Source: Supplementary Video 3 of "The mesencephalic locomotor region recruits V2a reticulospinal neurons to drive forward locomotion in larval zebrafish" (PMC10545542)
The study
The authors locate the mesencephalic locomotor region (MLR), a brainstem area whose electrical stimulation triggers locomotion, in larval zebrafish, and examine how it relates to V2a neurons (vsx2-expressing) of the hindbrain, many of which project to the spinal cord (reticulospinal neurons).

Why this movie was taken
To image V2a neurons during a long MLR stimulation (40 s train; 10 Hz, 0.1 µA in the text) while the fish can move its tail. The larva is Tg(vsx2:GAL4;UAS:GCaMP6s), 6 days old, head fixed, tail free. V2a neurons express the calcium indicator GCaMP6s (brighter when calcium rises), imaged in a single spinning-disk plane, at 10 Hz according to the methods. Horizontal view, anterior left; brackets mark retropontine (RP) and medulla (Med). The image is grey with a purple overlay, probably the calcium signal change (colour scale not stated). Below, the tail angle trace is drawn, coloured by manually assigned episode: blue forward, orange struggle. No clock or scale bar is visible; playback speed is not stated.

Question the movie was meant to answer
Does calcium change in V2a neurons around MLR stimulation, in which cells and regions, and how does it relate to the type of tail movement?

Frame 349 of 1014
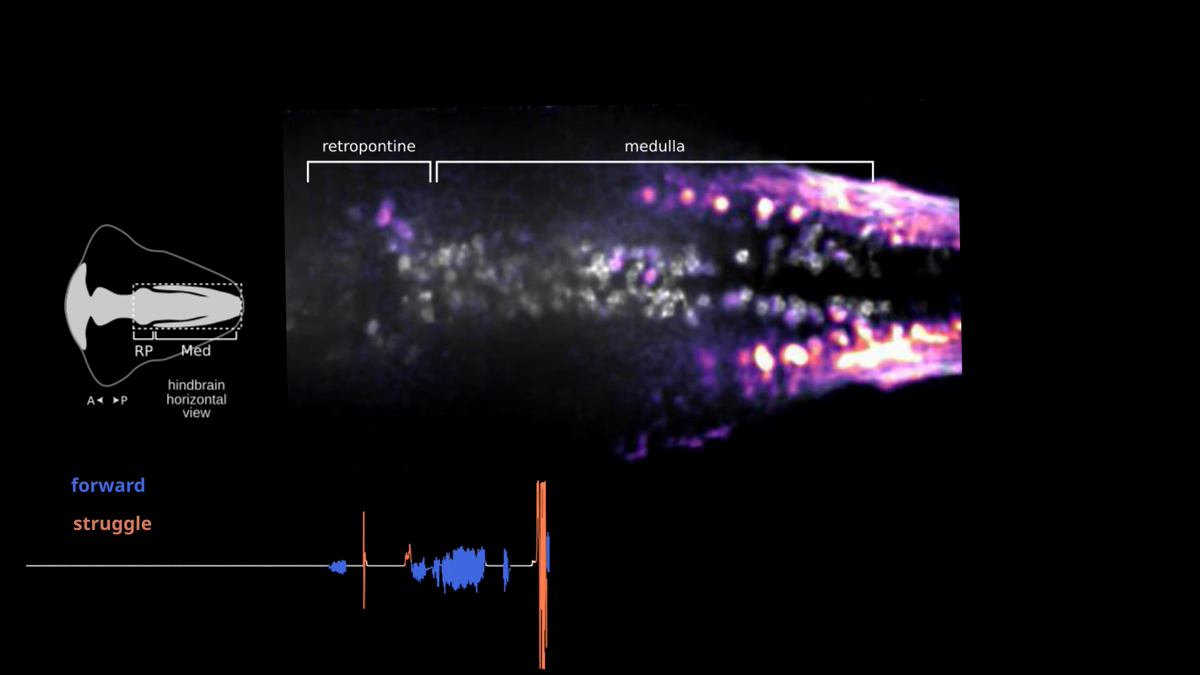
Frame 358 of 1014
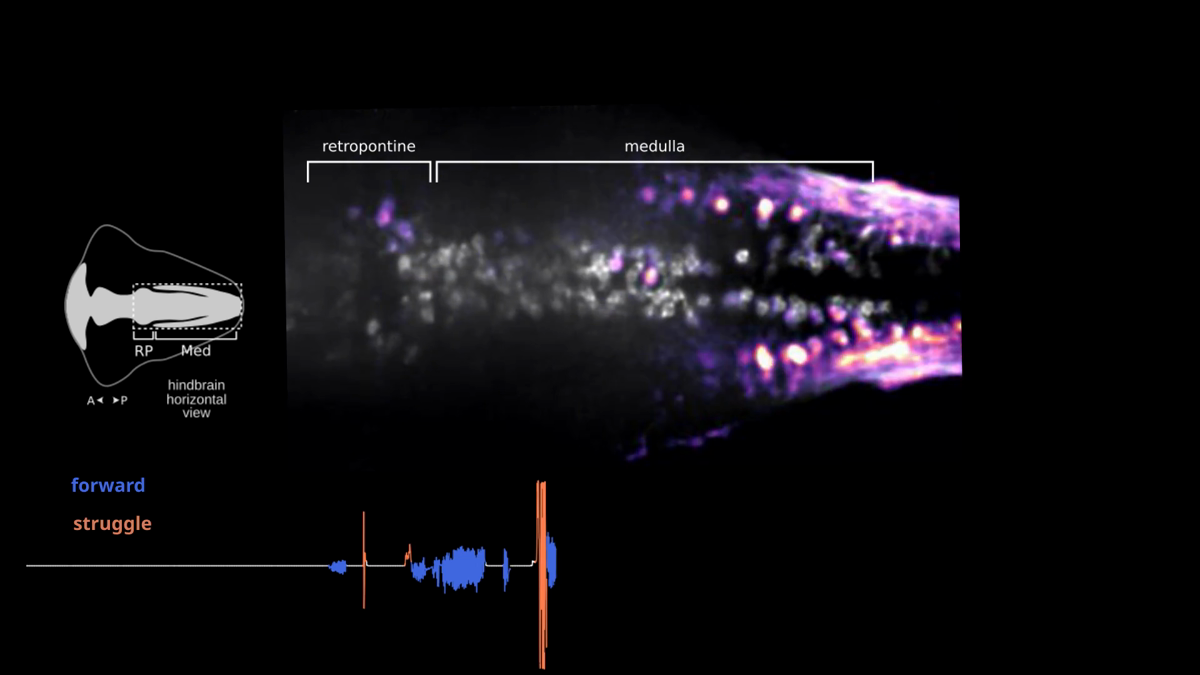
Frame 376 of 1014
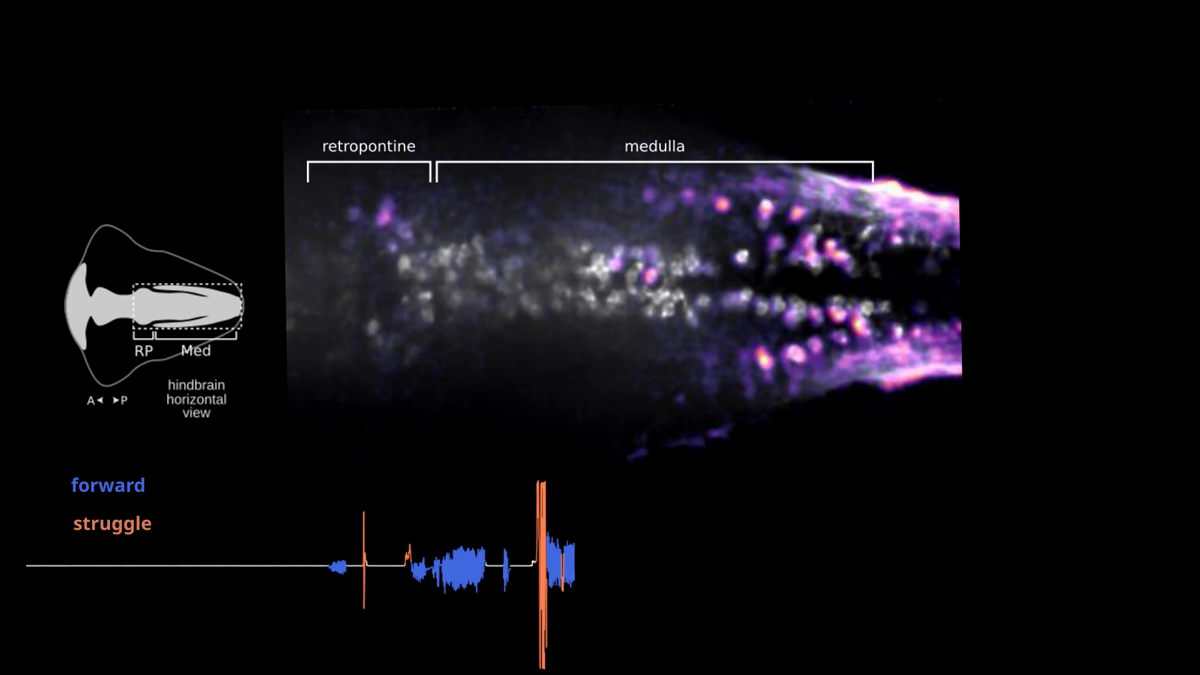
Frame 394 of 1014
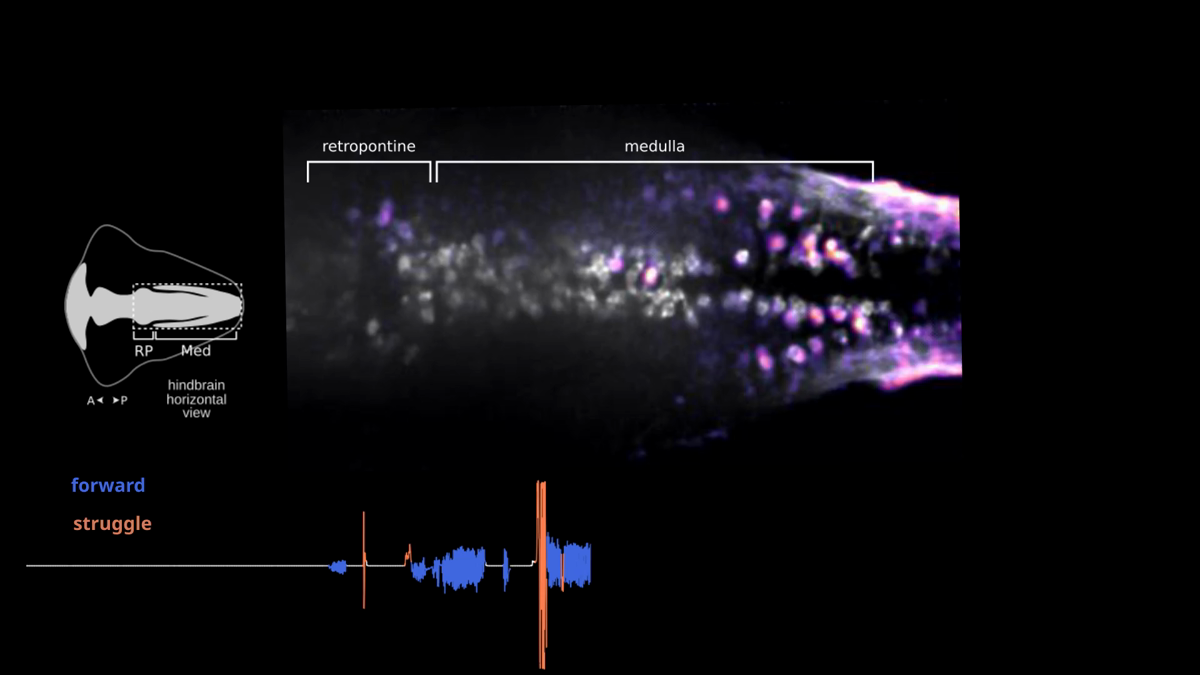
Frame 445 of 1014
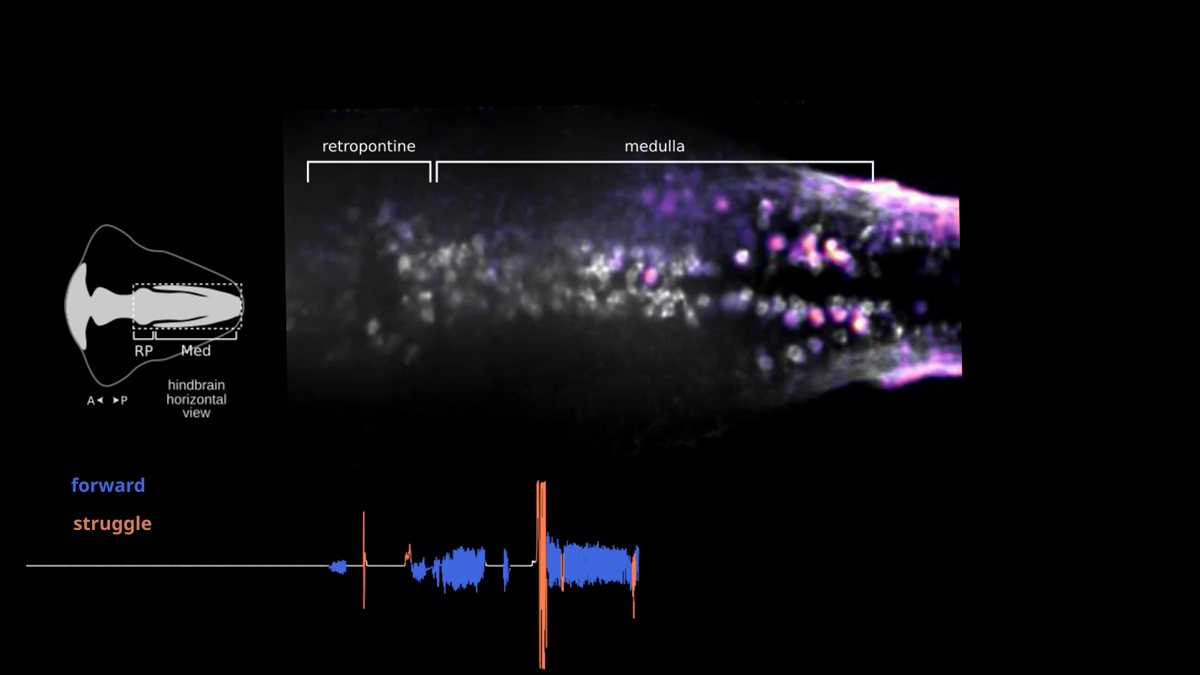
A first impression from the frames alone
One mid-medullary cell turns on around the largest struggle and stays marked for a long time, through swimming and a pause, then never returns. Seen: it becomes marked at 347-349, is strong at 358-394, dims near 434, is strong at 463-466, remains strong in the pause at 492 when medial swim cells have faded, weakens by 578, is faint at 607, and is absent in later bouts. In the same plane other somata decay much faster, so slow GCaMP6s clearance alone is a poor explanation. Inference: persistent firing or a post-struggle state signal, renewed by the struggle at 445. Unusually slow calcium clearance in this cell is an alternative.

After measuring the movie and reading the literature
A medullary cell pulses around a struggle
One hindbrain nerve cell that seemed to stay switched on for about 11 seconds around a fish's largest struggle in fact rose at least four separate times, fading between rises at a rate within the range of other cells, with one rise coming while the tail was still; what drives it is untested.

Three tests that would settle this could not be run: the cell shows no isolated response from which to take its own clearance, eye movements were not recorded, and there is one epoch in one fish. One test came out against a tidy story: rises are not significantly time-locked to the later struggles (p=0.064).

What is seen. A medial medullary V2a neuron is dark for 320 frames, marked for about 11 s around the largest struggle, and essentially dark after frame 660. Reading the overlay back as a time course shows that it is not steadily on. It rises clearly four times, at 347-355, 379, 445 and 485, with two small later rises, and falls in between. Marking begins at 327-331, just before the coloured struggle, not after it.

The decays, 1.2-2.1 s, are near the 1.5 s the authors assume. They are nevertheless in the slower quarter of 241 transients from other regions, median 0.98 s. Slow clearance alone still fails: the signal at 493 is more than twice what decay from 451 would leave, and renewed input is needed even with a 2.9-s clearance. Weak tonic firing remains possible, because with a 1.0-s clearance the gaps are not empty, and the cell is active for more of the epoch than most.

The rise near 485 comes while the tail trace is flat. It is local, and only 3 of 114 regions rise strongly then: this cell and two retropontine cells. One weaker neighbour of 113 other regions shares the overall waveform, r=0.92, with no signal bridging the two, though its rest rise is small.

Strong input follows 3 of 8 struggles. The second-largest, at 939, evokes almost nothing, while two small ones inside the epoch are followed by rises. So neither struggle nor its size predicts the cell.

What is untested. A temporary post-struggle state, eye movement, and a response to the continuing stimulation that did not reach the tail all remain open. Putative V2a eye-position cells are known in larvae, but nothing here tests that.

The source paper prints this cell: one thin trace in the struggle panel of Fig. 8d matches peak for peak (hand-read, r=0.988). The text calls struggle cells lateral and does not discuss this medial one. What remains is a description of one trace in one trial, with a rise at rest as its only odd feature.

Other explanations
Weak persistent firing with bursts on top: about 20%. For: residual input at tau 1.0 s, longer active time than most. Against: near-zero gaps at tau 1.5 s or more; this cell's fitted decays are mostly about 1.4 s.
Slow clearance alone or an overloaded cell: about 3%. For: decays in the slower quarter, longest 2.1 s; a display floor could hide more. Against: the 445 and 485 rises remain even at tau 2.9 s, and the signal returns to zero.
Motion, focus or bleed alone: about 5%. Against: still tail at 485; change confined to within about 13 px (zero at 13-20 px); seen over many frames. The 339-345 frames are unusable.
Possible drivers, not exclusive with the above and all untested: (a) eye movement, since putative V2a eye-position cells exist; against, silent outside the epoch. (b) response to the continuing MLR train without tail output: the train spans the pause, and two retropontine cells (405,232; 392,247) also rise then. In all, 3 of 114 ROIs rise more than 20 units, counting this cell; against, the two have different time courses and start earlier. (c) post-struggle state, the first reader's idea: same-epoch timing fits, but marking starts before the coloured struggle and 4 of 8 struggles give almost nothing.

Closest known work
Nearest: PMC10545542 (opened). Same cell and trial plotted in Fig. 8d; left over is only the description of separate rises, one at rest, in a medial cell.
PMC6449084 (opened, passages): hindbrain V2a calcium during struggle, escape and spontaneous swims; mentions putative V2a eye-position cells with persistent activity. The passages read describe no multi-second train.
PMC6134141 (opened, passages): hindbrain imaging in tail-free larvae; struggles excluded.
PMC10098025 (opened, passages): review of lamprey Start, Maintain and Stop reticulospinal cells under MLR drive. Varied timing is shared; this cell fits none cleanly.
PMC7618495 (abstract in search only, not opened): context-specific reticulospinal modules in larvae; may account for a cell active in only some struggles.

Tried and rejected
Steady signal: rejected by peaks and troughs. Slow clearance alone: rejected by new rises, although the cell's decays are slower than the median. Strict struggle detector: rejected, strong input after 3 of 8. Time-locking to later struggles: not established, p=0.064. Struggle size as the rule: rejected by spans. Start after the struggle: rejected, marking begins at 327-331. Motion for the rest rise: rejected by still tail and distance rings. 'Silent between pulses': withdrawn, since it depends on tau. First decoding run failed on an edge pixel, corrected in a check. Colour match in Fig. 8e: inconclusive.

